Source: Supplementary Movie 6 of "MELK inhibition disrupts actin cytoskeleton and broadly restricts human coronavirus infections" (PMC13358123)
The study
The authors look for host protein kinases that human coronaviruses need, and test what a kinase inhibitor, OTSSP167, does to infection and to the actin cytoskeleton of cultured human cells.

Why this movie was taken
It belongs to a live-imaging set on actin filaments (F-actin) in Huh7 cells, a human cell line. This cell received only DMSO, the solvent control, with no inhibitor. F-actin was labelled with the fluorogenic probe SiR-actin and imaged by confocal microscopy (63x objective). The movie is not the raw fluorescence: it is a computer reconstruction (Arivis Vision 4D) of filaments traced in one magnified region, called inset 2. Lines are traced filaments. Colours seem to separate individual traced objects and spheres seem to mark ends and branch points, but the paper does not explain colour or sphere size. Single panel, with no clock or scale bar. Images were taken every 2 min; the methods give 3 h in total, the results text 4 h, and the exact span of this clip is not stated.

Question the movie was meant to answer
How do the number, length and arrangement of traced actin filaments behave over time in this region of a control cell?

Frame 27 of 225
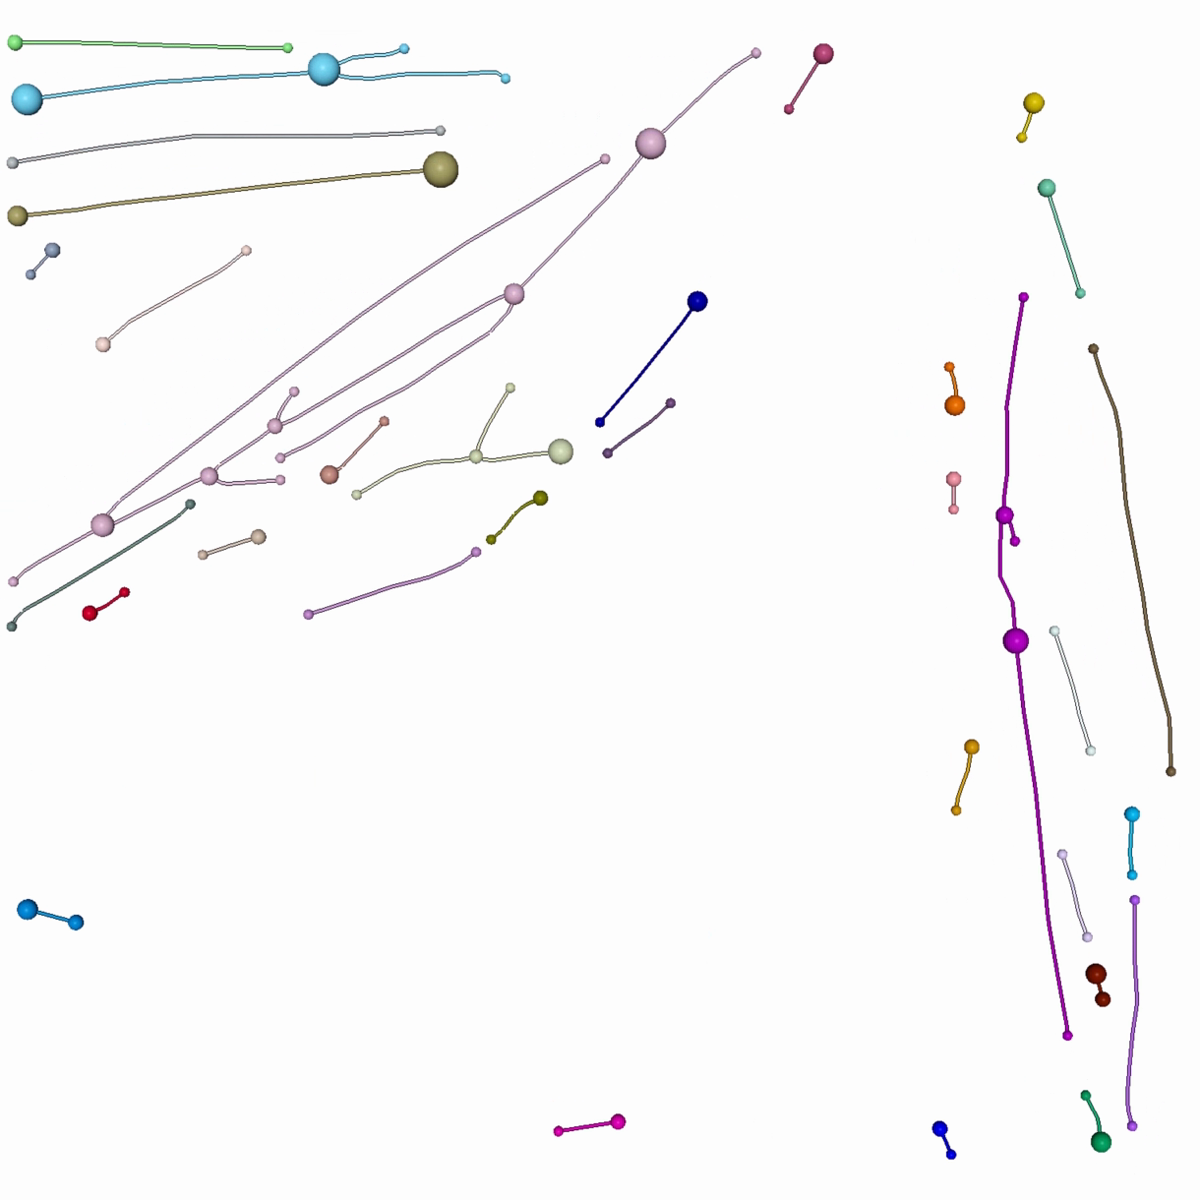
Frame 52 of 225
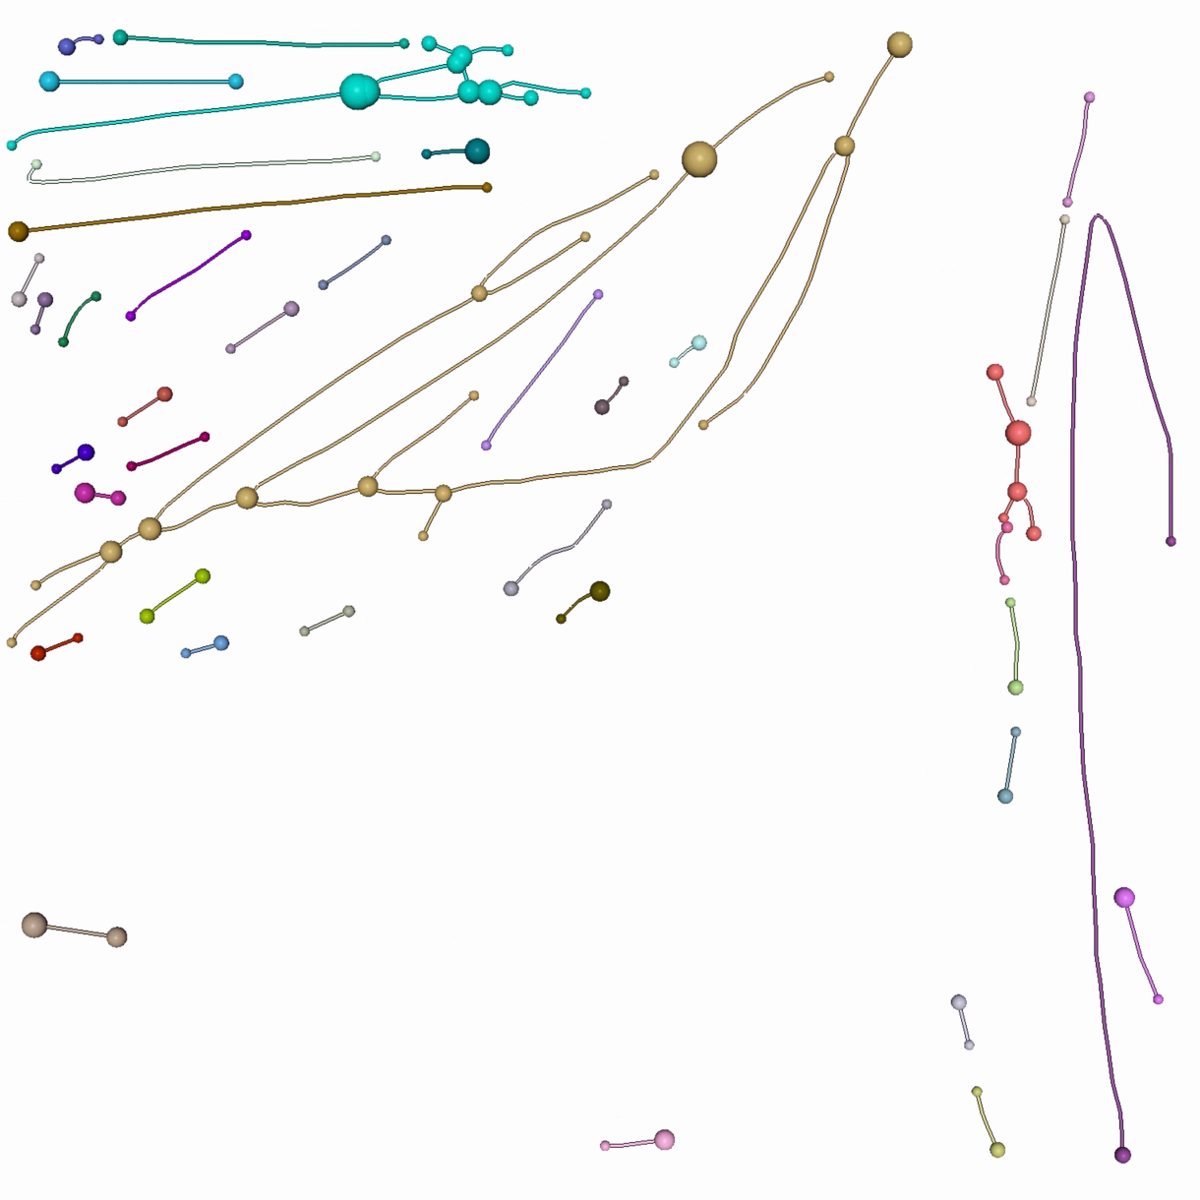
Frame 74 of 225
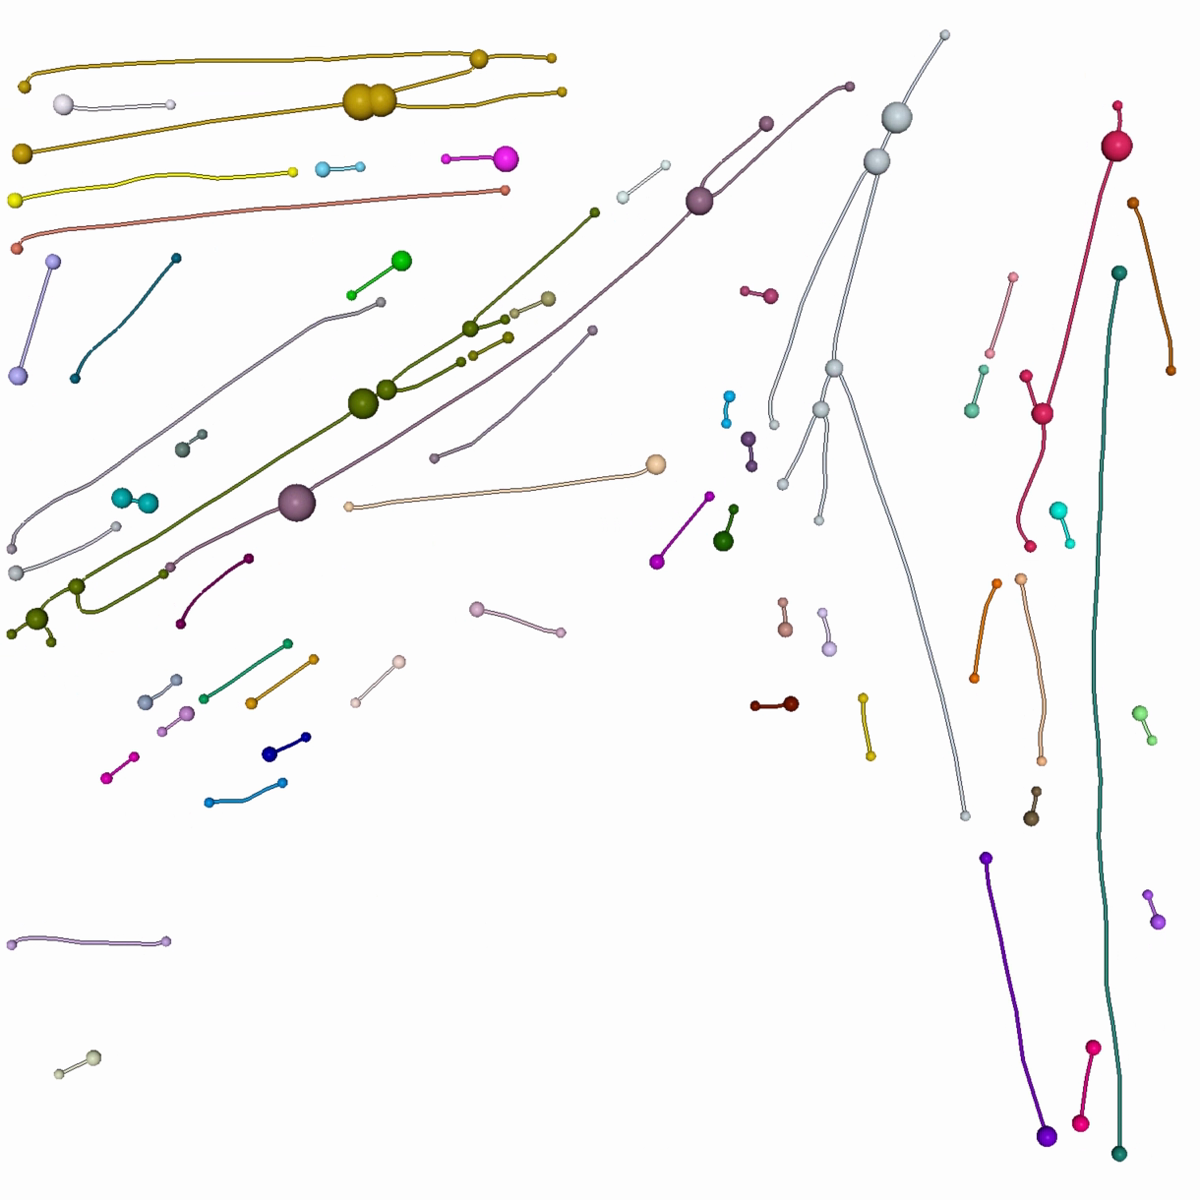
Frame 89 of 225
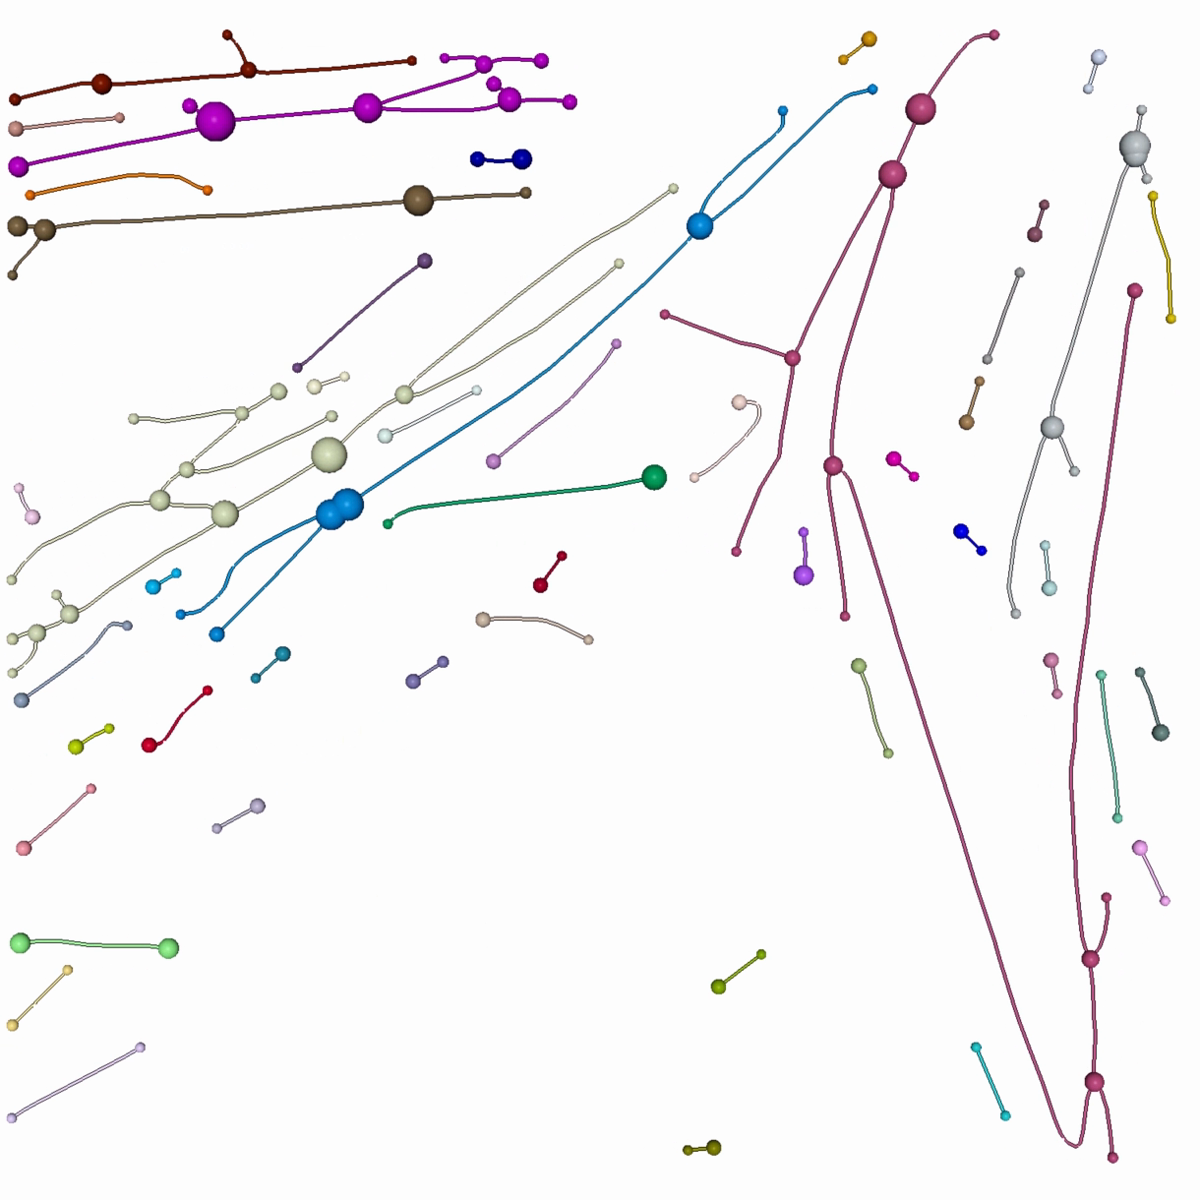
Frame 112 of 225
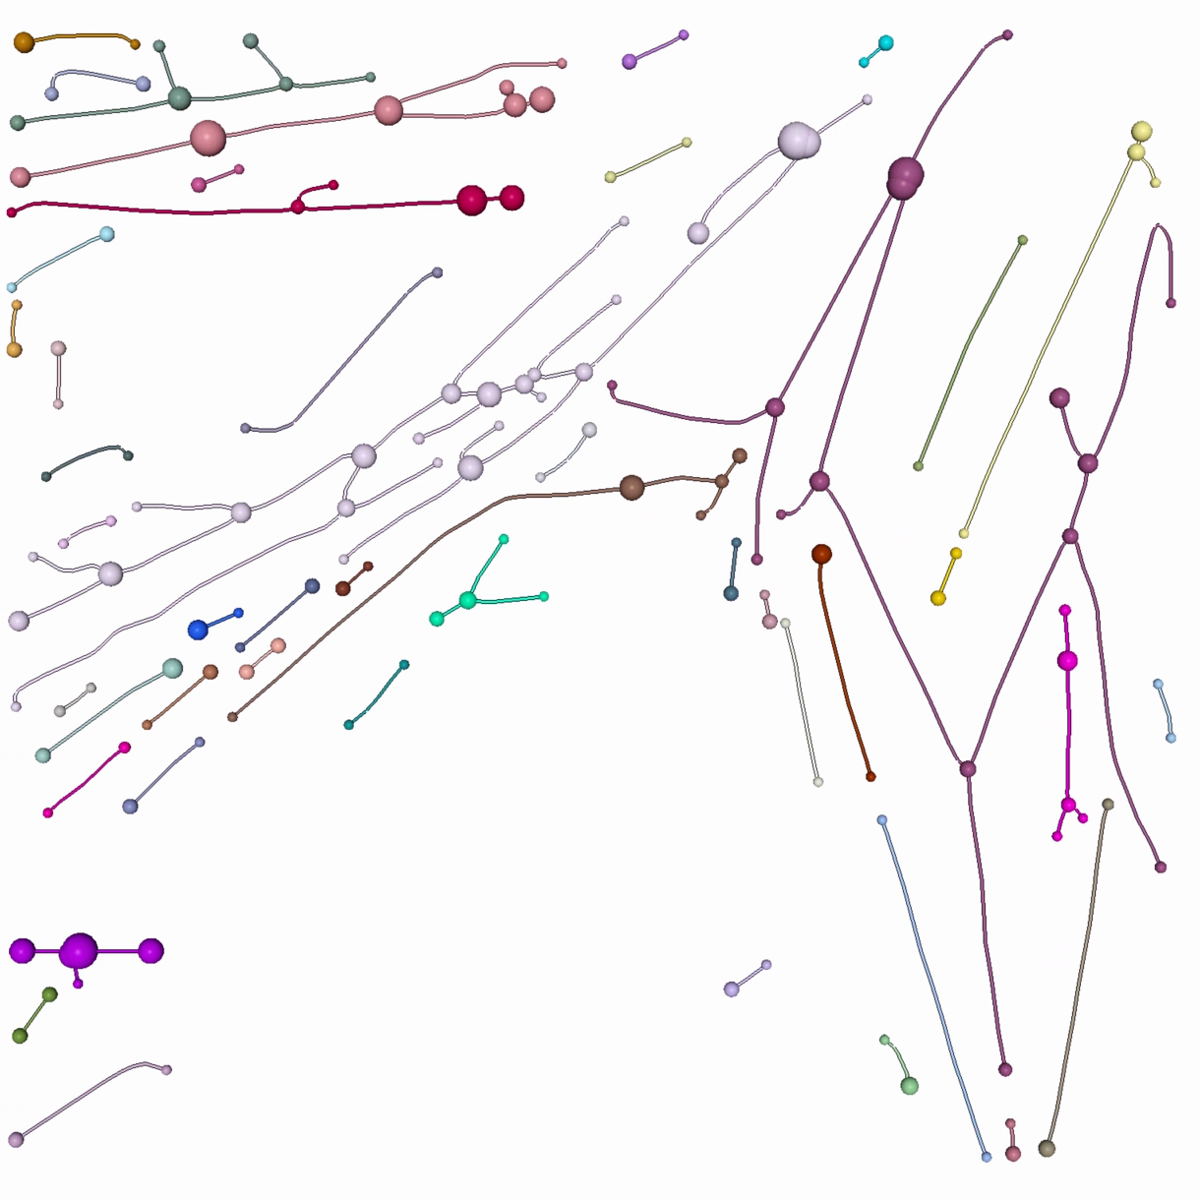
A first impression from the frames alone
Neighbouring cell's main bundle pivots about nearly fixed tips through the whole movie. Seen: the main bundle starts almost horizontal and ends tilted by roughly 25-30 degrees. Its adhesion-like tips near the cell contact hardly move, while its other end sinks progressively (compare frames 27, 117, 154, 187, 224). The notes describe link changes here but not this slow rotation, and use the array as a stationary reference. Inference: one end is anchored while the cell body or the opposite adhesion moves, or tension with the lower cell turns the array. The oblique bundles of the lower cell also change orientation, so the two cells might be mechanically coupled or simply both moving.

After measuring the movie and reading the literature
Actin bundle swings about its fixed outer tip
In one untreated cell, one thick actin cable turned by about 20 to 27 degrees over three hours around a nearly fixed outer tip, while its inner part swept across a neighbouring cable and ended in line with a second, stationary bright spot.

Nothing here labels adhesions, myosin, the nucleus or cell junctions, and the event was seen once, in one cell. Cause and anchoring are therefore untested.

What is seen is solid. The rendered movie shows a bundle going from nearly level to clearly tilted, and the raw recordings show the same, so tracing software did not create it. The thick upper bundle turns from about 0.5 to 27 degrees by ridge fitting, or 3.5 to 25 by a ray measure. The field rotates by only 0.1 degree, and the same test recovers an imposed 2 degrees. The outer tip drifts with the field in the first hour and then stays put to 0.4-1.5 micrometres; the least favourable whole-movie drift estimate allows 2.6.

Two details limit the first reading. It is not the whole array: of four bundles in that corner, three turn the same way, while the parallel one just below turns slightly the other way, is crossed, thins and breaks. And the rate varies: slower in the middle and faster at the end. One measure suggested a full pause, but the ray angles and the sinking of the inner part do not show it, so I withdraw that claim.

The inner part sweeps downward across the neighbour. From about 84 minutes a short oblique bundle with a bright, stationary end lies below it; by 180 minutes the main bundle runs straight to that spot. The best reading is a stress fibre held at its outer tip whose inner part is carried by the moving actin network and lines up with a second anchor. Capture cannot be told from overlap in projection.

The driver is open. A dark area taken as the nucleus moves about 14 micrometres downward relative to the tip, a direction that suits a pull. But once the shared trend is removed the two do not correlate (-0.27), and one bundle turns the opposite way. Towing may contribute but is not shown. Coupling to the lower cell rests on one lagged correlation. A chiral swirl, known in confined fibroblasts, has some bundles for it and some against.

The paper plots length and intensity, and its Fig. 4d stills show the tilt, but the passages read do not describe it. The nearest work, on arcs and dorsal fibres maturing into doubly anchored fibres, already explains this kind of remodelling. What remains is one example of a fibre crossing its neighbour and ending on an existing spot.

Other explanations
1. Whole-field or stage rotation: excluded (0.11 deg; positive control passes).
2. Trace switches bundles: excluded as the full account, because the raw tip segment turns continuously and begins before the crossing. Joining the short bundle does contribute to the final line.
3. Towing by the translating cell body (0.2): direction fits 3 of 4 right-corner bundles and cannot be excluded as a component. Against: opposite turn of the lower bundle, late L1 turn (33 to 14 deg) against the predicted sense, and no correlation after detrending.
4. Chiral swirl of radial fibres (0.1): R_main, R_third, R_upper, late L1 and late T3 turn anticlockwise on screen. Against: the lower bundle turns clockwise, T2 goes 115 to 125 deg late, L1 (25 to 33) and T3 (140 to 152) first turn clockwise. T1, L2 and LT tracks are unreliable. Image handedness unknown.
5. Coupling to the lower cell (0.1): untested for cause. Its mean orientation changes mostly early (26 to 74 deg); detrended correlation 0.35 over the movie, 0.81 at a +4-frame lag but -0.62 at -8. One pair of smooth series and a box of mixed bundles.

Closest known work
Nearest: PMC4714978 (passages read): dorsal fibres and arcs flow inward, fuse and become ventral fibres anchored at both ends, while other dorsal fibres disassemble. Same: reorganisation into a doubly anchored fibre and loss of a neighbour. Differs: U2OS cells, arc fusion, no thick bundle swinging over its neighbour in the passages read.
PMC6432717 (passages read): radial fibres anchored at focal adhesions tilt in one direction; nucleus follows the swirl. Differs: confined single cells, one handedness, no second anchor described in the passages read.
PMC9922260 (passages read): quantifies radial-fibre tilt about the focal adhesion to cell-centre axis on micropatterns.
PMC9120458 (passages read): dorsal cables carry the nucleus past immobile ventral fibres; related only.
PMC12582641 (abstract only): stress fibres rotate with the keratocyte cell body; a rolling motion.
Left as new: one example of a fibre crossing its parallel neighbour and ending on a pre-existing second spot. Eight searches, not nine as I first wrote, did not find this; that is limited.

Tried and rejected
Field rotation (rejected). A 70-min pause in turning (withdrawn: present in ridge end points; not in ray angles, a check, or inner-ridge offsets). Void displacement as pacemaker (trend only). Lower-cell coupling (one lagged pair, not accepted). Left-versus-right test of translation against swirl (mixed, several tracks unreliable). Precise tip stability (drift estimates disagree). Lower-bundle angles after about u40 and raw-inset angles at k=26-29 (tracking failures). First drift script failed on a library argument.

